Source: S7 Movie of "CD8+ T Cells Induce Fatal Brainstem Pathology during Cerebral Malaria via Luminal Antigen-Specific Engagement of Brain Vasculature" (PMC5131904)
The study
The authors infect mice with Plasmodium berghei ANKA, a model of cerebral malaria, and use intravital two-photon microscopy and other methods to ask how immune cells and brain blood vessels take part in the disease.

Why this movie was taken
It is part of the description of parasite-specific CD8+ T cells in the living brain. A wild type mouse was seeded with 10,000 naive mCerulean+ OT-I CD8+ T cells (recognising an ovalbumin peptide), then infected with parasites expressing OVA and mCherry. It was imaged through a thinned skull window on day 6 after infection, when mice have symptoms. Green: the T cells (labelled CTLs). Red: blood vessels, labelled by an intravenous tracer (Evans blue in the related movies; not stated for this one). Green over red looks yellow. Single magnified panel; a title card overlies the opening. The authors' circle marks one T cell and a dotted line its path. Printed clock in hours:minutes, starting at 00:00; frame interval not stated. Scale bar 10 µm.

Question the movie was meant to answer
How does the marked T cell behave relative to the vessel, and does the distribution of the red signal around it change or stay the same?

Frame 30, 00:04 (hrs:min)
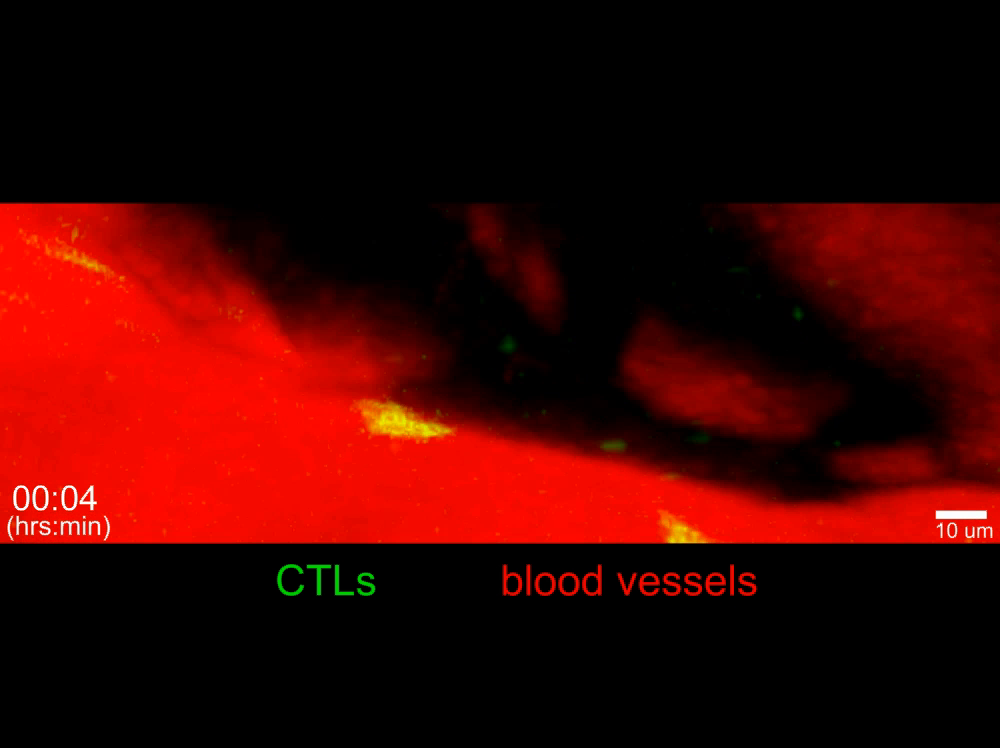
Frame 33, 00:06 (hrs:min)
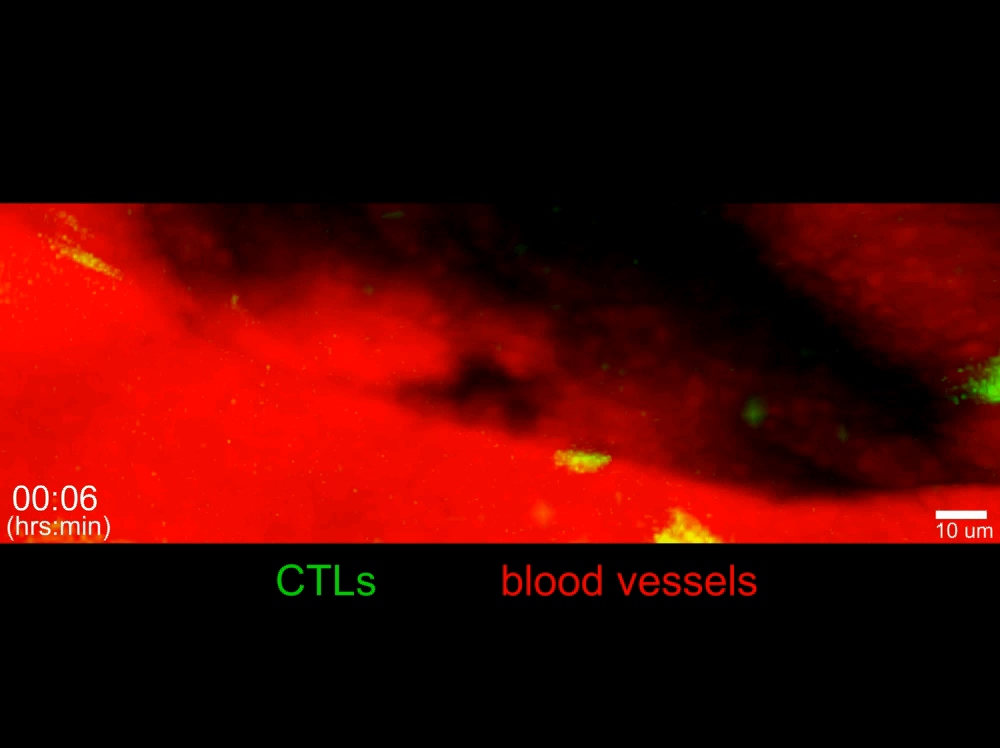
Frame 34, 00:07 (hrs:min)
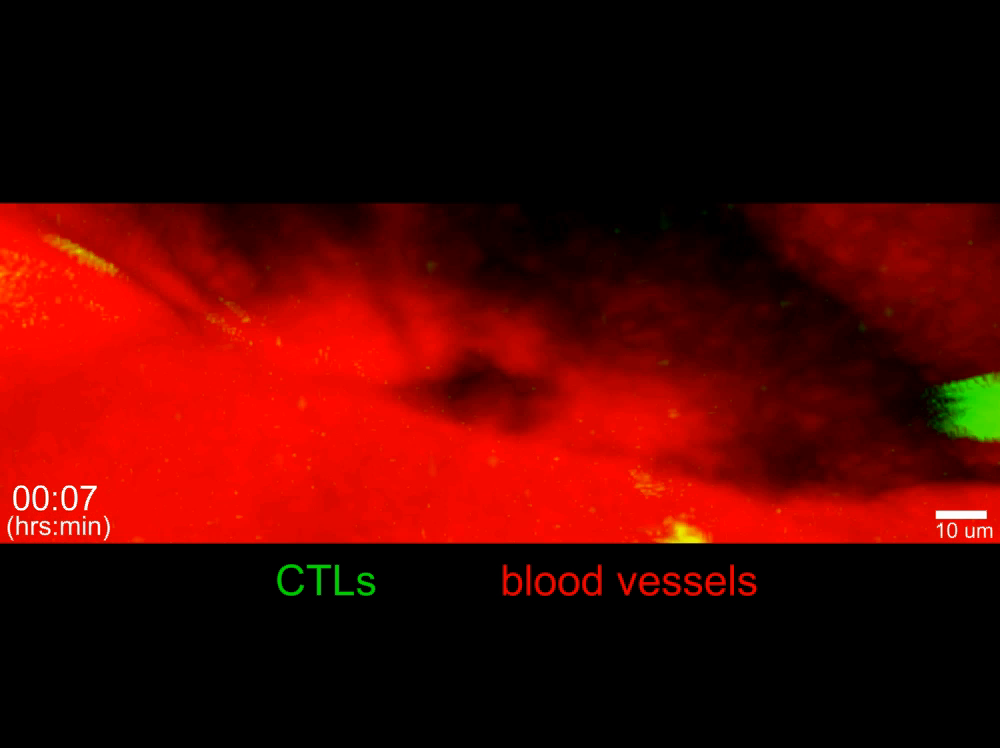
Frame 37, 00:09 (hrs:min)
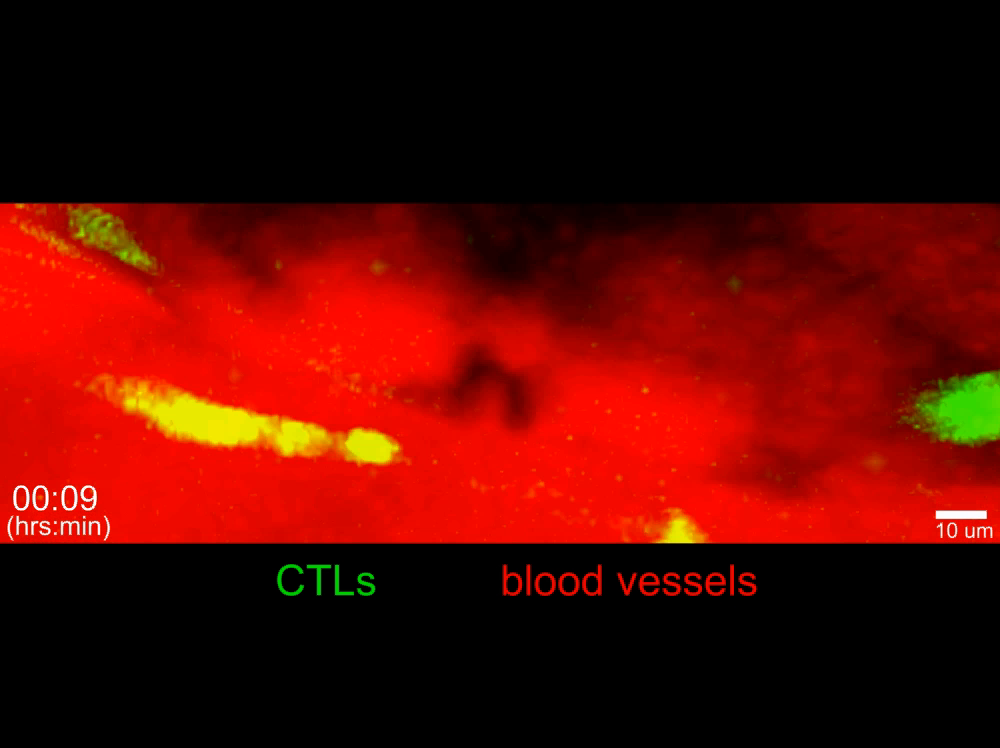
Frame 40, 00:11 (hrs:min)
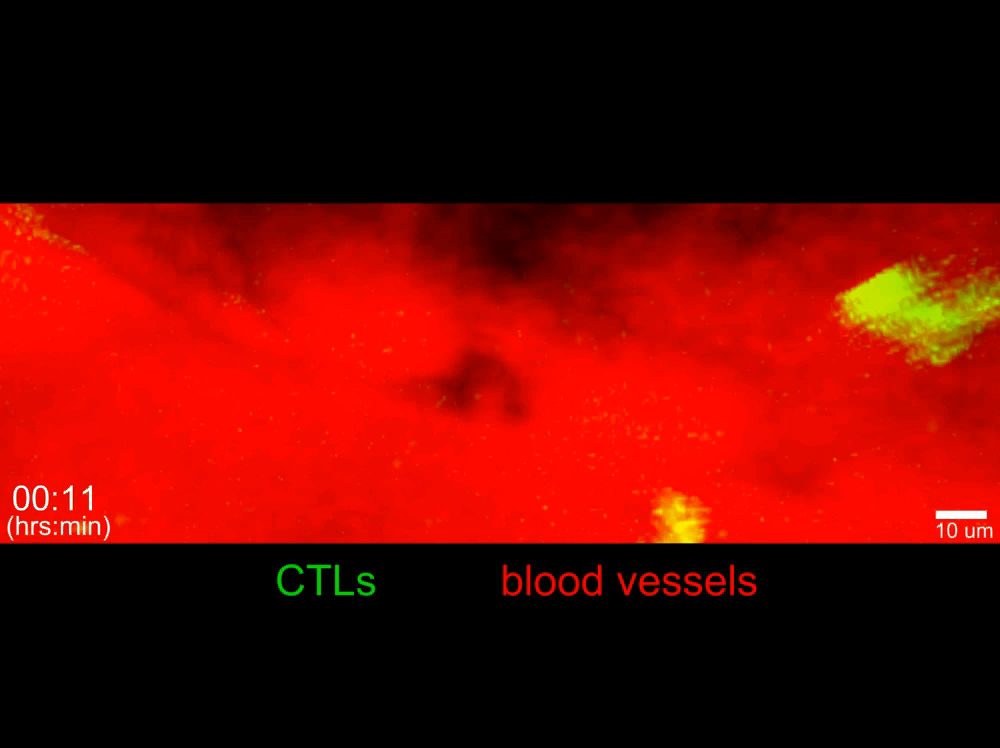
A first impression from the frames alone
Leak begins abruptly within about one minute behind a crawling CTL, then runs along the wall and overtakes the cell. Seen: the border is sharp to 00:03. At 00:04 haze lies along about 50 µm of wall that the CTL passed 1-3 minutes earlier. By 00:06 dim haze is 20 µm or more ahead of the cell, and by 00:09 most of the tissue is filled. The change is all-or-none along a stretch of wall rather than a halo centred on the cell. Inference: the endothelium may open locally and plasma then run along a low-resistance perivascular or subpial path, or the opening itself may spread from one endothelial cell to the next. Either would make the CTL's position a poor guide to where plasma escapes.

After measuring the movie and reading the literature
Brain vein leaks suddenly, perhaps at two places
In one vein of one mouse with cerebral malaria, dye began leaking along about 55 µm of wall within about a minute beside a crawling T cell, and about a minute later a second bright patch rose just ahead of the cell, although one recording cannot show whether this was a second opening or dye that had flowed round an obstacle.

The claim that plasma from one opening ran along the wall and overtook the T cell could not be settled: that needs depth slices, labelled endothelium and many tracks, and this is one T cell beside one vessel. What the movie does show is a sudden leak.

Until 00:03 the tissue outside the venule is dark. At 00:04 all 11 of 11 measured 5-µm stretches from 0 to 55 µm of wall brighten together at low thresholds; at a higher threshold 7 of 11 do and the rest follow. The T cell had passed most of this wall 0.5-3.4 min earlier and lies at its front end. Nearby wall has not moved, and the parent movie S6, which contains the same field, shows no brightness step at that minute. A focus jump is very unlikely.

Haze ahead of the cell is also real. At 00:05 and 00:06 tracer near the wall is brighter 80-95 µm along than in the nearer gap at 60-75 µm. At two of three thresholds the far patch crosses before the gap; at the lowest they tie for 3 of 4 gap bins. At 00:06 the far patch fades outward from the wall. I favour two local openings, at about 50%. Several measurements go the other way. Farther from the wall at 00:05 the gap is brighter than the far patch, as spread from the first patch would give. A dark object persists in the gap, so plasma may have come round it (about 35%).

The T cell sits at the end of the first patch and then inside the second, so this movie does not show its position to be a poor guide. Cause is untested. A second T cell stays inside the vessel beside the second patch, and two others parked at the opposite wall have no leak mapped nearby until late (by eye). A brightness step at 00:09-00:10 prevents later filling from being quantified.

None of four other movies opened gives an independent repeat: S6 is the same event, S2 shows established leaks, and sampled frames of S5 and S9 show no comparable new one. The paper reports that this cell's path is temporarily associated with leakage; Fig 3, the figure for this experiment, plots no onset. Venular leak with adherent leukocytes is known in this disease. What is left is an unreported detail of one event.

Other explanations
1. One opening, then plasma spreading outward and round an obstacle (about 35%). For: dark patch at 60-75 µm to 00:15; outer haze at 00:05-00:06 decreases away from patch 1. Against: patch 2 is brighter near the wall than in its outer haze at 00:05-00:06. This is close to the first reader's low-resistance path.
2. Opening spreading from one endothelial cell to the next (about 10%). For: order follows the CTL. Against: a segment appears to be skipped; no endothelial label.
3. Focus, drift or display change at 00:04 (under 5%). Against: fixed wall and S6 reference regions.
Separate question, cause: a second CTL stays inside the vessel beside patch 2, and pressure, parasites or unlabelled leukocytes are unmeasured. Against simple contact causing a minute-scale opening: the S6 map, read by eye, shows two CTLs parked at the opposite wall of the same vessel for most of the recording with no leak mapped nearby until about time point 30. Haze reaches the crop edge, so entry from outside the view is possible for part of patch 1.

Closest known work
Nearest: PMC5131904 (opened), same event, reported as leak temporally associated with the CTL path. Left as new: sudden onset over about 55 µm and a second maximum ahead of it, in this one event. Next: PMC4256476 (opened, passages), intravital Evans blue leak beside postcapillary venules with adherent leukocytes in the same disease; no minute-by-minute onset map in the passages read. PMC4643016 (opened, passages): perivascular arrest of CD8 T cells, leak measured in bulk, endothelial apoptosis rare. PMC4102563 (opened, passages): leukocyte behaviour in brain vessels, leak only discussed. PMC3486917 and PMC5976979: search abstracts only, not opened.

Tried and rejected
Wall finding on the first crop failed because it included the caption strip and was redone. Phase correlation in a check used that crop and is not relied on. The template match in a check was wrong for the same reason; a check replaced it. A check gave no output. The field-wide CTL and leak map was too sparse for statistics.

